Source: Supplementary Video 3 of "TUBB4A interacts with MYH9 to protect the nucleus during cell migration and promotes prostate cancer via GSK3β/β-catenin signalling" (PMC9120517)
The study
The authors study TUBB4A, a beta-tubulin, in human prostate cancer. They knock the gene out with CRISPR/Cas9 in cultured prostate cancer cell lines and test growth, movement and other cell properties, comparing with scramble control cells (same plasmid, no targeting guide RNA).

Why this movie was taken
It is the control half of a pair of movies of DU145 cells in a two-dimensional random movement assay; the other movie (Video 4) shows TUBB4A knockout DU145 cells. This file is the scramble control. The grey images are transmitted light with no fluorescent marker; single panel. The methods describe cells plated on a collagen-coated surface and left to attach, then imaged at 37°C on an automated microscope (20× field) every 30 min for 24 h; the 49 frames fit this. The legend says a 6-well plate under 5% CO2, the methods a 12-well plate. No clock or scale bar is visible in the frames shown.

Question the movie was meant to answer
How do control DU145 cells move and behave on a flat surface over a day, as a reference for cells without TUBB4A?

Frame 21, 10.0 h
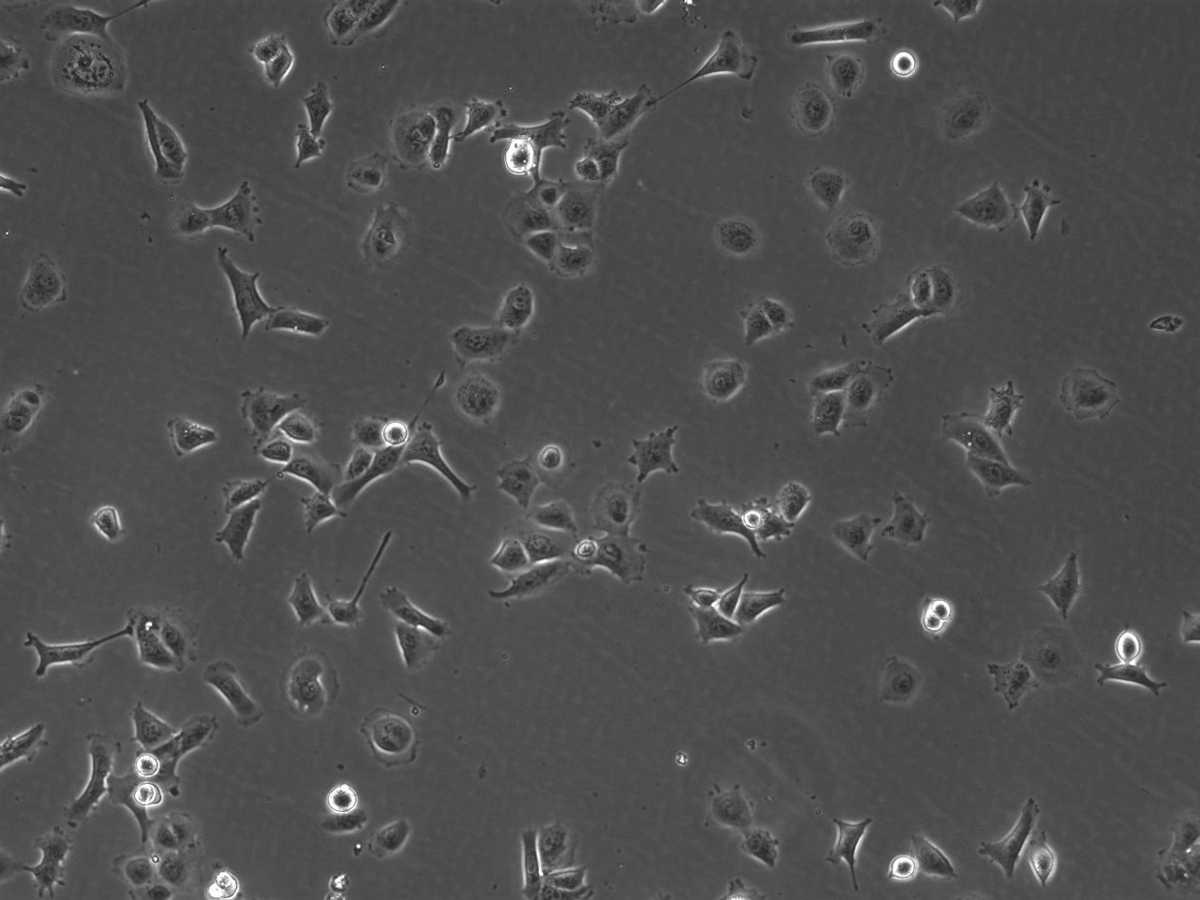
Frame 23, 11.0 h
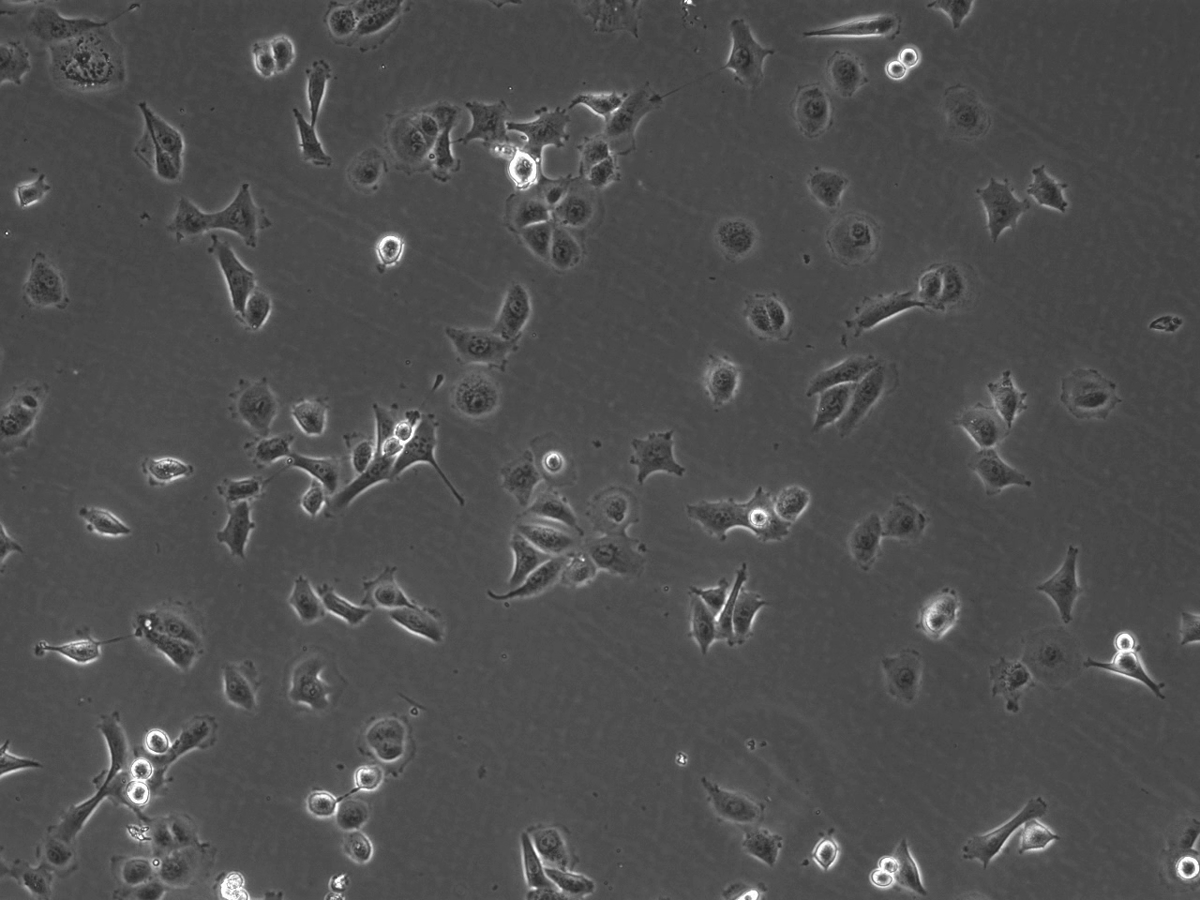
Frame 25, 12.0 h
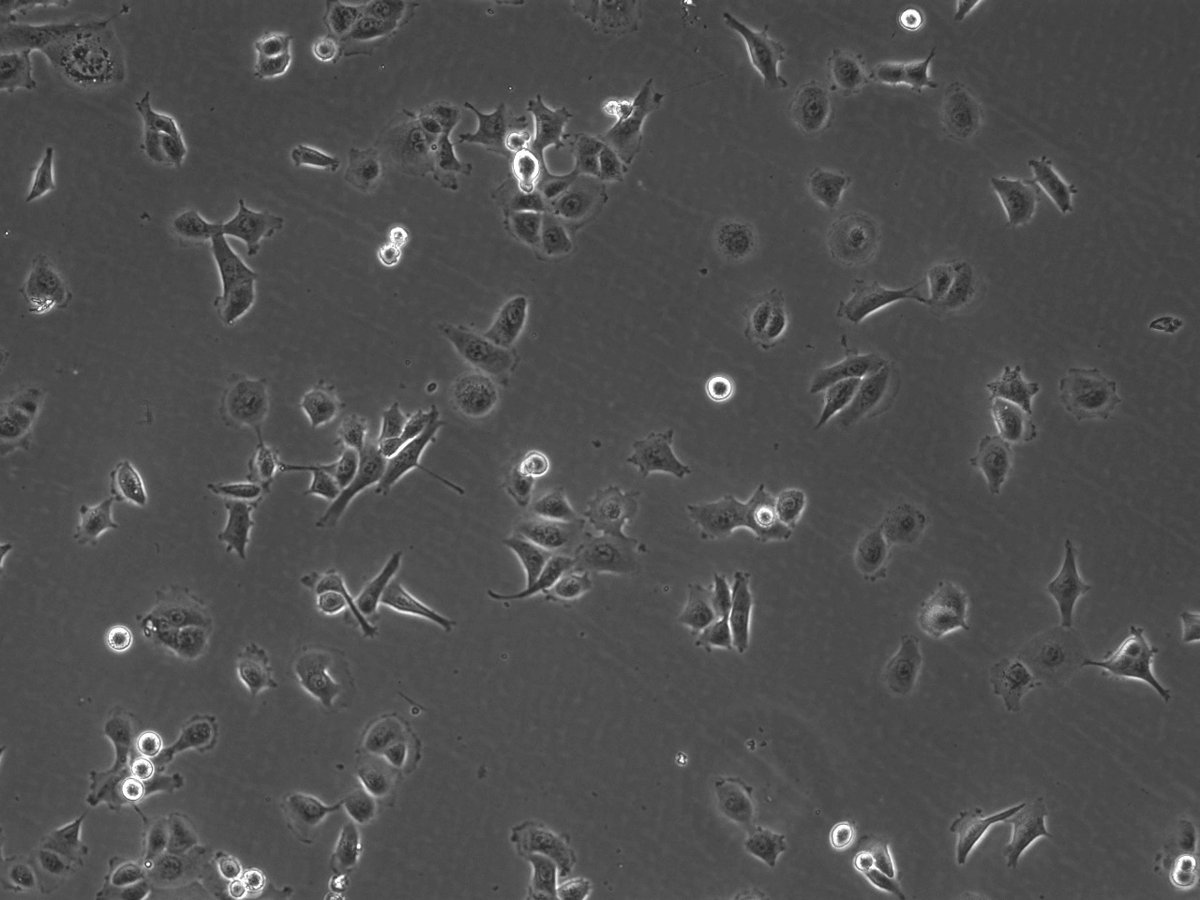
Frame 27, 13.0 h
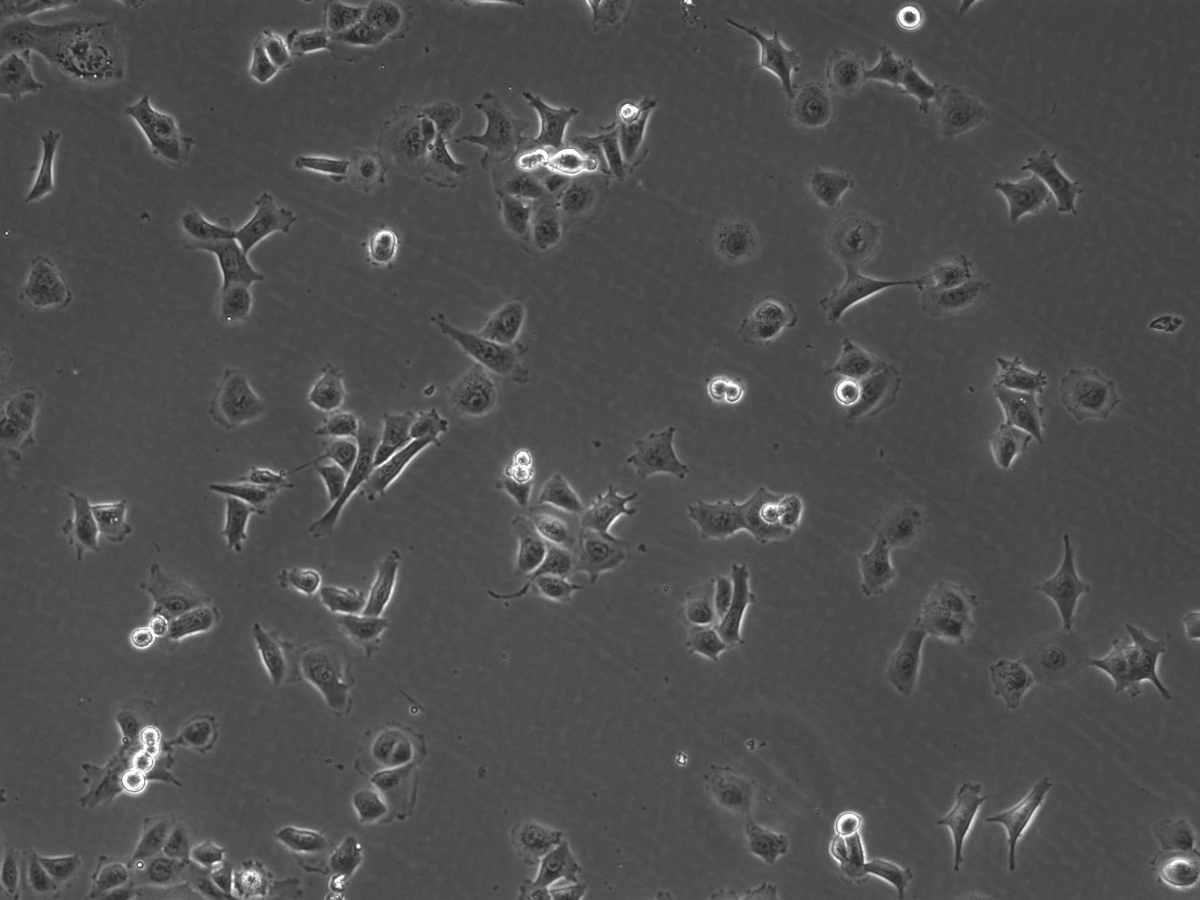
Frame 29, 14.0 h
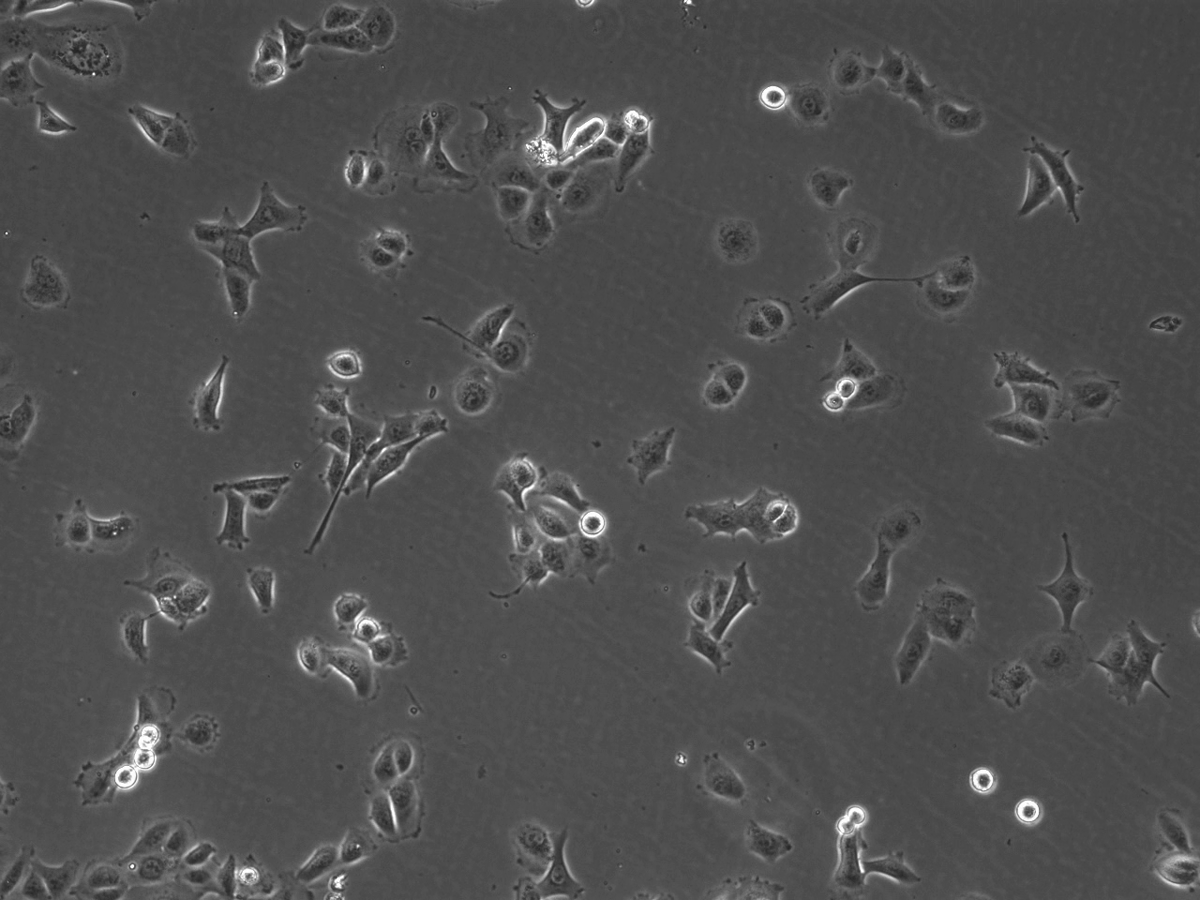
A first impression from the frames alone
A torn-off tail tip appears to persist as a small adherent cell fragment for about half a day. Seen: the spindle's tail reaches up and right with a bulb-like tip from about 7.5 h. At 10.0-11.0 h the bulb is a small dark oval on a thin strand. By 11.5 h no strand is clear, yet a small oval remains near the same place through 24 h, with only slow displacement. Established: migrating cells can rip tails and leave membrane or cytoplasm when rear adhesions outlast tension. Inference: this may be an anucleate fragment shed because rear release failed. The notes discuss tail retraction but not a lasting shed body. If common, tail scission would be a migration readout that depends on adhesion turnover, where microtubules act. Stuck debris is the main alternative.

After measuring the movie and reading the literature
A severed cell extension leaves a lasting fragment
In one event in a control prostate cancer culture, the swollen tip of a long cell extension came loose when its connecting thread vanished, and it was still on the dish as a small oval body when the day-long recording ended, although the whole culture slowed sharply for the last nine hours.

This is one event, and the tests that would prove a sealed piece without a nucleus (DNA, membrane and adhesion markers) cannot be run on this film.

The first reader saw a tail bulb become a small oval that lasted to the end. The pixels bear this out. The spot where the bulb came to rest was empty background in frames 1-15 and turned dark at frame 16, when the tip arrived. Bulb, thinning thread and later oval form one continuous series. The thread is thin at 10-11 h and absent at 12 h. The body covers 52-59 px2 while attached and 39-46 px2 once loose, and changes from nearly round to rod-like between 12.5 and 14.5 h. It is present at 24 h by eye; automatic tracking fails on most frames after 15 h. Pre-existing debris is excluded.

The explanation needs three corrections. First, this was not clearly a rear tail. Between 6.0 and 8.5 h its tip advanced about 38 px outward, while cells at its base seemed to stay close, by eye. It thinned as the adjoining cell rounded, two bright rounded cells appeared beside its base, and a further cell moved in. Its owner is unclear. Severing is well supported; failed rear release, or any other cause, is untested. Second, both DU145 movies shift at frames 31-32: contrast falls and frame-to-frame change drops by more than half, and still by about half after allowing for contrast; the PC3 movies show no such fall. The reason is unknown. Only about 3 h of free existence precede the shift. Third, from 15 h the body touches a neighbouring cell, so later adhesion may not be its own.

Two other tails broke or vanished, one here and one in the knockout, both after the shift. No matching loose oval was found in 0 of 3 other movies, but the screen was incomplete. No rate and no claim about TUBB4A is possible.

The paper's searched text and Fig. S3 do not mention such an event; they use these films only as evidence of slower knockout movement. Fragmentation of cells that cannot retract is established: the nearest paper opened describes it in endothelial cells given a bacterial effector, and dendritic cells without microtubules rupture into motile pieces. Migrasomes are smaller and large oncosomes arise from blebs. What remains is a single traced example of a known kind in a scramble control culture. A shorter interval with DNA and membrane dyes would show whether the piece is a sealed cytoplast and which cell shed it.

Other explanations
1. Debris stuck there already: excluded by the empty site in frames 1-15 and continuity. Probability 0.02.
2. A different object after 11.5 h: unlikely; steps at 11-12.5 h are 1.3-8.1 px with no second candidate in the crops. Probability 0.04.
3. Still tethered by a strand below resolution: not excluded. Rounding and turning of the body after 12 h and loss of the thread argue against it; contact from 15 h leaves re-tethering or fusion open. Probability 0.09.
4. Sub-hypothesis about cause: severing tied to rounding or division of the adjoining cell, or to a neighbour pushing in, instead of migration tension. Timing fits in 1 of 1 event, but one coincidence is not a test and the owner of the extension is unclear (lower spindle or box-shaped cell). About 0.4.
5. Better labelled a migrasome or large oncosome: migrasomes are given as 0.5-3 um and large oncosomes as blebs of 1-10 um. This body is larger than the first and came from an existing tip, not a visible bleb. About 0.1.
6. Microtubule or TUBB4A effect: not testable from one event in a control movie.

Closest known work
NEAREST OPENED: PMC7842960 (passages): Bartonella BepC in endothelial cells acts through GEF-H1 and RhoA; failed rear detachment fragments migrating cells, and the fragments show no apoptotic or necrotic morphology. Same: severed cell pieces. Differs: bacterial effector, strong phenotype, endothelial cells. What is left as new: one traced example in a scramble control DU145 culture, with an outward-growing tip and its later contact with a neighbour.
PMC7265309 (opened, passages): loss of microtubules or Lfc makes dendritic cells fail to retract protrusions and rupture into motile pieces; rupturing in that path-choice movie is stated only for drug-treated cells. Differs: immune cells, confinement, perturbation; this piece barely moves.
PMC11187097 (opened, passages): migrasomes, 0.5-3 um, at tips and crossings of retraction fibres, released when fibres break. Same: swelling at a fibre tip. Differs: size and outward tip.
PMC6639931 (opened, passages): DU145 and DU145R80 cells shed large oncosomes from blebs. Same line; different route.
PMC10723291 (abstract only): a C. elegans leader cell fragments without Rac.
PMC13419584 (abstract only): motile neutrophil cytoplasts in lung.
Classic papers on membrane left by cell rears did not come up in the searches and were not read.

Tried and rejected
First tracker lost the object at frame 21 because the step (about 10.7 px) exceeded its search radius; redone with a wider radius. That tracker failed on most frames after 31 as contrast fell, so late positions are by eye. An automatic screen for small bodies in four movies found mainly debris, cell parts and rounded cells; it held the known object as one track only in frames 21-30, so it misses the later, low-contrast part, and its printout was cut off within Video 1, so nothing was listed for Video 2. Video 2 candidates were picked by eye. Hence no rate per cell and no control-versus-knockout comparison. Its first run stopped with an error. Rod-like bodies in Video 4 (299,146 and 21,152) show no tail origin in the inspected panels and look like settled debris. An elongated body in Video 2 stays on a long thread and was not a small fragment. Whole-frame phase correlation was not used for drift, since moving cells affect it.

